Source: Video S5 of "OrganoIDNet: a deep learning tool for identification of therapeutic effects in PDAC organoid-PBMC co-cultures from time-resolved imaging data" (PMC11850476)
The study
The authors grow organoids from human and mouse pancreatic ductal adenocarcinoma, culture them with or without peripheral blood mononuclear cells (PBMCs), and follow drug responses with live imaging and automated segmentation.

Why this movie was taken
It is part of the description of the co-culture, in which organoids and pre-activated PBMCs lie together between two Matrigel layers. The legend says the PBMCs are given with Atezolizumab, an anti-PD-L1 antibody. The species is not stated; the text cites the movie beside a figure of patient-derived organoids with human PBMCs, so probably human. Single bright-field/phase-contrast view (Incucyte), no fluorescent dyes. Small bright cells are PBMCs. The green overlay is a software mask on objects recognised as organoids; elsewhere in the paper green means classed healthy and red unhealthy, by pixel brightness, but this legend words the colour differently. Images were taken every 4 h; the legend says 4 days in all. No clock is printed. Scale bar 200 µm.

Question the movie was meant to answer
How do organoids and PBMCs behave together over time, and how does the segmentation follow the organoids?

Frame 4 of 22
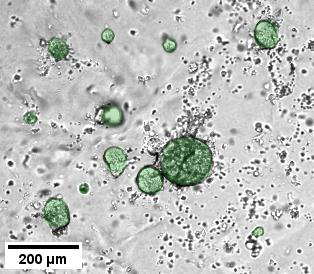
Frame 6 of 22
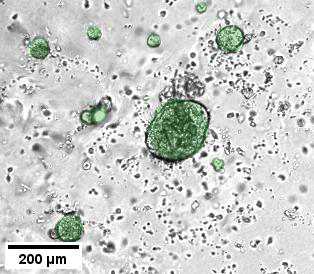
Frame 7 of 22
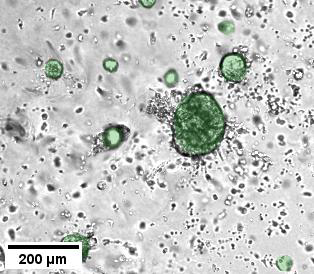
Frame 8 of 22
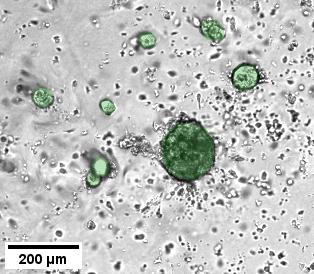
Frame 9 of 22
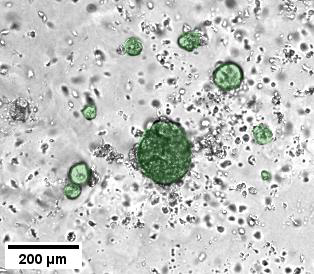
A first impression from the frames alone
The large organoid itself moves through a nearly coherent field, toward and past the PBMC column at its upper pole. The notes treat each approach and retreat as uneven gel movement. Read together, the landmarks give a simpler pattern. Measured from the large organoid on the contact sheets, about six neighbours on different sides all shift in the same direction, by roughly 160-200 µm in 12 h. Those beyond its upper pole come closer and the one beyond its lower pole falls behind. Contraction toward the organoid would bring all of them closer, so the odd body out is probably the large organoid. The biggest step is between frames 6 and 7. The PBMC column lies ahead of it, compacts in frame 6 and is then beside it. Inference: a PBMC-matrix strand may pull the organoid, or this thick body may slide separately because it spans the interface of the two Matrigel layers. Single-cell-like crawling of the whole epithelium is less likely.

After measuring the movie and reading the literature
Large tumour organoid glides past its neighbours
In one co-culture movie a large pancreatic tumour organoid travels roughly 175 µm in about 12 hours through a nearly still field; one large organoid in a movie with no visible immune cells does the same, but none does in the untreated sandwich culture, so what moves it is untested.

The observation is real, in 1 large organoid and 1 episode. Between frames 4 and 7 of S5 (12 h at the stated interval) all 5 neighbours tracked move 20 to 32 px down the image while the large organoid moves 38 px up. Its residual is (54,-186) µm against their mean, and (54,-172) µm after allowing the field to stretch or contract linearly. A sixth organoid below also recedes, so contraction towards the large one is not the main cause. Frames 6-7 hold the largest step.

Background texture shifts with most neighbours, though the correlation is weak in 4-5 and 5-6; block matching agrees. Background-corrected, the large organoid travels 174 µm. It is the main odd body out, but not the only one: the upper-right neighbour moves 103 µm in the same interval.

The cause is untested. The reader offered pulling by a PBMC strand or sliding at the Matrigel interface. The column lies on the path, but in frame 7 its clump sits at the organoid's left side rather than ahead (by eye), which fits being pushed aside at least as well. In S2, where no PBMC carpet is visible, 1 large organoid travels 197 µm in three frames relative to 5 neighbours, passing small organoids and fusing. PBMCs are thus probably not necessary for such travel.

A measurement against that reading: in S4, the untreated sandwich and the nearest control, 0 of 27 large-organoid windows reach 100 µm, and only 1 of 154 small-organoid windows reaches 150 µm. A PBMC contribution in the sandwich therefore cannot be excluded, and I put it at about 20% including simple steering. S1 and S3 are nearly still with the same tracking, so the method does not invent movement. S2's format and frame interval are not stated.

Dismissing whole-epithelium movement as less likely was not justified: chicken intestinal organoids travel at 10-20 µm/h in Matrigel and fuse (PMC6514079). Active migration, fusion relaxation and passive slip cannot be separated here without z-stacks, beads or inhibitors.

The paper does not report this. It presents the sandwich as positionally stable and treats merging as area and count changes; none of the co-culture figures, 6 to 12, plots position. This is a new case of a known kind. It also cautions (inference) that a moving organoid that absorbs neighbours can lower counts and raise areas without killing.

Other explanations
1. PBMC strand or column pulls or steers the organoid (about 20%). For: the column lies on the path and is compact in frame 6 (by eye); S4, without PBMCs in the same format, has 0 of 27 large windows at 100 µm. Against: in frame 7 the clump is at the organoid's left side, not its leading pole; 1 large organoid in S2 moves as far with no PBMCs visible. Needed test, not available: myosin inhibition or PBMC-free matched field.
2. Purely passive slip, with the thick body carried separately at the interface (about 10%). For: soft two-layer gel in Methods. Needed test, not available: beads in each layer, z-stacks.
3. Gel contraction towards the organoid as main cause (about 4%). Against: the lower organoid recedes; affine residual 172 µm. It may add to the upper-right organoid's approach.
4. Fusion shifting the centroid (about 3% alone). Against: the partner lies lower left, opposite to travel, and the biggest step follows fusion.
5. Stage, crop or display artefact alone (about 3%). Against: the difference is within the same images. It explains most of the neighbours' common shift.

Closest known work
Nearest opened: PMC6514079, chicken embryo intestinal organoids in Matrigel. About 10% migrate at 10-20 µm/h, 144-458 µm in 24 h, and fuse. Same: whole-organoid travel, similar speed (about 14.5 µm/h here if frames are 4 h), fusion, no added immune cells. Differs: species, normal tissue with some myofibroblasts, 30 min frames; ROCK inhibitor blocked fusion, not migration. Left as new: one probable human PDAC example in a PBMC sandwich.
PMC13563877 (opened by keyword): same sandwich with CAR T cells on PDAC organoids; no organoid displacement in the passages read.
PMC10060271 (opened by keyword): organoid merging lowers counts; names migration as something imaging could study.
Not opened, abstracts only: PMC12859480 (displacement as an imaging error), PMC9885251 (prostate organoid spreading on ECM), PMC10903482 (collective cell migration within mammary organoids).

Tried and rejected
First background script gave no output; replaced by masked FFT correlation. S5 frames 1-4: background unreliable, not interpreted. Automated column measurement failed, as texture merges into one component from frame 4; column judged by eye. A rule that larger organoids move faster: suggested in S5 and S2, opposite in S4, rejected. The wider claim in my first draft, that S4 repeats the finding, is withdrawn: S4 has 12-21% of single steps above 10 µm/h, but 0 of 27 large 3-frame windows at 100 µm. Caveats on a check: windows overlap and are not independent; four background shifts were entered by hand (S5 4-7, S2 10-11), the last from neighbours.

